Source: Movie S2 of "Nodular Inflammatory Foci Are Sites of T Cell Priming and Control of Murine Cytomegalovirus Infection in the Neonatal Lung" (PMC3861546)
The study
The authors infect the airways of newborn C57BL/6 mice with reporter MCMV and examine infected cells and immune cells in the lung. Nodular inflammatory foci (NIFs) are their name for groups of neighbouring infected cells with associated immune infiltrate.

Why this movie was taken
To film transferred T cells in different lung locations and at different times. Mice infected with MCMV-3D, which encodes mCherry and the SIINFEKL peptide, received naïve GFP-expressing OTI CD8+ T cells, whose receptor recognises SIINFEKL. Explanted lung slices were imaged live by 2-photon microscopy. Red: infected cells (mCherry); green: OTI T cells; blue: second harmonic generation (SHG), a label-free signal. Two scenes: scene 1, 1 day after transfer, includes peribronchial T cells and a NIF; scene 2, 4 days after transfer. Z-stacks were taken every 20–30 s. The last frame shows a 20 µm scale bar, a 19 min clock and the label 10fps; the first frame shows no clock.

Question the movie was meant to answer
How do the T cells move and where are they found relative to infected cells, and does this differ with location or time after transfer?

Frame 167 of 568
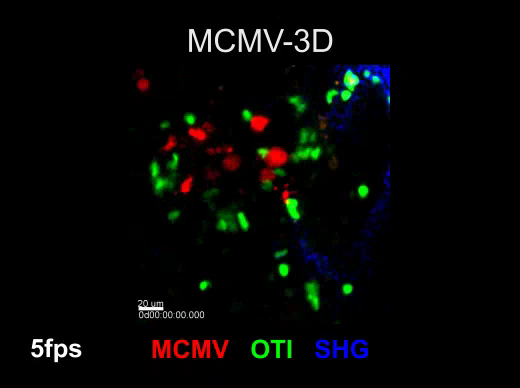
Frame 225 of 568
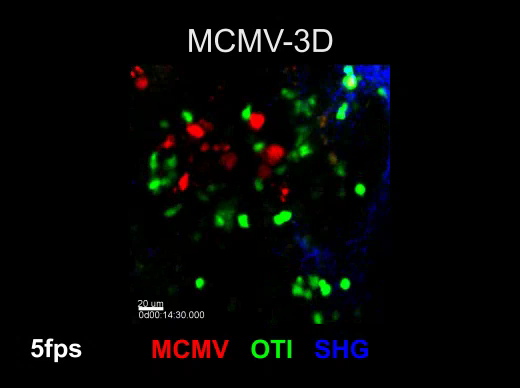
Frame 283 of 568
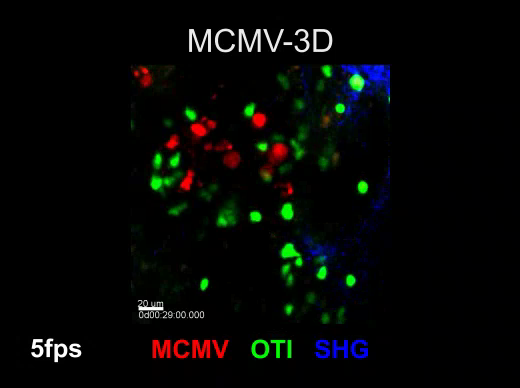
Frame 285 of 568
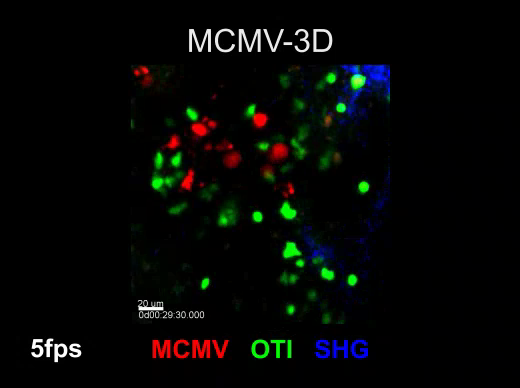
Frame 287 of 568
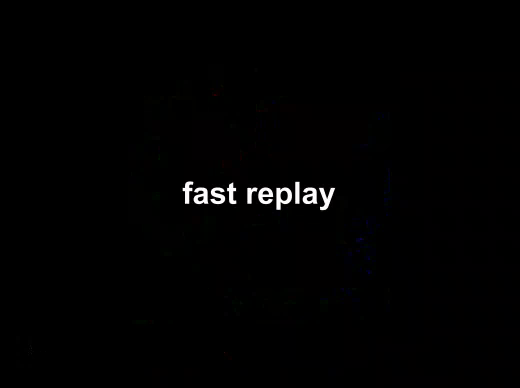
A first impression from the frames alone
T cell restraint is local: NIF cells jostle in place while peribronchial cells regroup a few cell widths away. Seen: over 29.5 min, OTI cells on the large infected cells and on the focus's far flank change shape without leaving. OTI cells at the far end of the bronchus and between the largest infected cell and the airway regroup every few minutes. The notes' tracking puts about 7% of 2-min intervals above 4 µm in the NIF, against about 40% along the bronchus. Established: antigen recognition slows T cells. Inference: a short-range stop signal in the focus, which could be antigen on infected cells or on unlabelled APCs, or confinement by the tissue. Both compartments share one slice, so viability and temperature are matched. Only one field is shown, and frames 295-353 replay 167-285.

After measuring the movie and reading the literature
T cells stall in infected lung foci
In one field of infected newborn mouse lung, most virus-specific T cells inside an infected patch (15 of 18 tracks) stayed nearly on the spot while most of those around the lower end of the nearby airway crawled about (12 of 14 tracks), a contrast the authors had already reported.

One thing first: the cause is untested. No antigen block or irrelevant T cells were filmed, and the only antigen-negative foci show 4 of 6 nearby tracks slow, much like 39 of 52 with the SIINFEKL virus. That is too few to decide, but it does not support antigen as the reason for slowing.

What is seen is solid within one field. One day after transfer, 15 of 18 T cell tracks in the infected focus move less than 3 µm in two minutes on average, while at the far end of the airway none of 14 do and 12 of 14 reach 4 µm. The top of the airway is mixed (6 of 13 slow), and so is the strip between focus and airway (2 of 4). Focus cells also change shape in place. The difference survives seven tracker settings and appears without tracking: after two minutes the green image is 0.91 correlated in the focus and 0.48 at the far airway, with infected cells at 0.98. Later frames replay the same sequence.

Several measurements limit the claim. Three of three isolated cells away from infected cells are equally still; round and unchanging, they may be dead or lodged. Motion steps up beyond about 40 µm from infected cells, but distance predicts nothing within either zone, so a short-range stop signal is not demonstrated.

Other movies repeat the slowing, not the airway contrast. Near infected cells, 7 of 11 and 16 of 19 day-1 tracks are slow, and 10 of 12 and 6 of 10 on day 2, when only 6 of 18 distant tracks are. On day 4 the pattern reverses: 10 of 37 near and 13 of 19 far tracks are slow. Mobile cells near infection speak against simple trapping, though field and cell state differ.

The paper's figures favour antigen-presenting cells: T cells lie closer to them than to infected cells, accumulate only with SIINFEKL virus, and remain in lung when egress is blocked. None of this tests arrest, and lymph-node cells are activated too. Antigen-driven slowing stays the best inference, at about 60%.

It is not new. The source says that, in this scene, peribronchial cells 'not next to infected cells were not confined', unlike focus cells. Spleen Listeria foci give the closest independent parallel, with polyclonal controls. Only the numbers and caveats are added here.

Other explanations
Tissue confinement, crowding or other antigen-independent slowing in foci: about 25% as main cause. For: 4 of 6 MCMV-2D tracks near red are slow too; dense CD11c+ network (S4); polyclonal T cells also slow in Listeria foci (PMC3063765). Against: on day 4 only 10 of 37 tracks near red are slow, though that is another field with differentiated cells.

Airway side is the special, permissive zone: about 10%. For: 3 of 3 isolated cells away from infection are still; in S1 example 2, 2 of 3 tracks beyond 40 µm are slow, and on day 4 far tracks are slower than near ones (13 of 19 against 10 of 37 slow). Against: the isolated cells are round and barely change shape (possibly dead or lodged); far cells are faster in S1 example 1 (0 of 2 slow) and on day 2.

Measurement artefact: under 3%. Pixel correlation, tight links and the red reference agree. Projection hides depth motion everywhere; swaps inflate airway speeds.

Slice damage or temperature: under 5%; one field holds both behaviours, but local viability was not measured.

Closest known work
Nearest: PMC3861546 (source, opened): same contrast, same scene, same antigen/APC reading. Left as new: only the measured counts and the caveats (isolated still cells, mixed strip, uninformative MCMV-2D comparison).
PMC3063765 (opened): Listeria foci in spleen; specific CD8 T cells slower inside foci (3.64 µm/min) than peripheral or distal (5.23, 5.37), with a polyclonal control showing antigen-independent and antigen-dependent slowing. Differs in organ, pathogen, effector cells.
PMC5028057 (opened): influenza trachea; blocking peptide/MHC reversed arrest. Differs: effector cells, no focus against bronchus comparison.
PMC3606384 (opened): influenza lung; day-6 T cells more confined, close to DC clusters.
PMC6112668 (imaging-term search, a check, no match): MCMV NIFs with CD4 and CD8 T cells.
PMC13128127 (imaging-term search, a check, no match): early-life MCMV CD8 T cells.

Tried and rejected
Drift or line jitter: red cells stay fixed. Tracker dependence: seven settings. Graded distance effect: not found within either zone. MCMV-2D as motility control: near red 4 of 6 slow, similar to MCMV-3D 39 of 52; too few to decide. Farther 2D tracks: 1 of 1 slow at 16-40 µm, 0 of 1 beyond 40 µm. Airway contrast in S1 example 2: edge not labelled as bronchus, 2 of 3 far tracks slow. Day 4: crowded (157 tracks), identity swaps likely; near cells mobile but far cells slow, opposite to scene 1. Parenchyma outside the NIF: 0 of 1 other track slow.

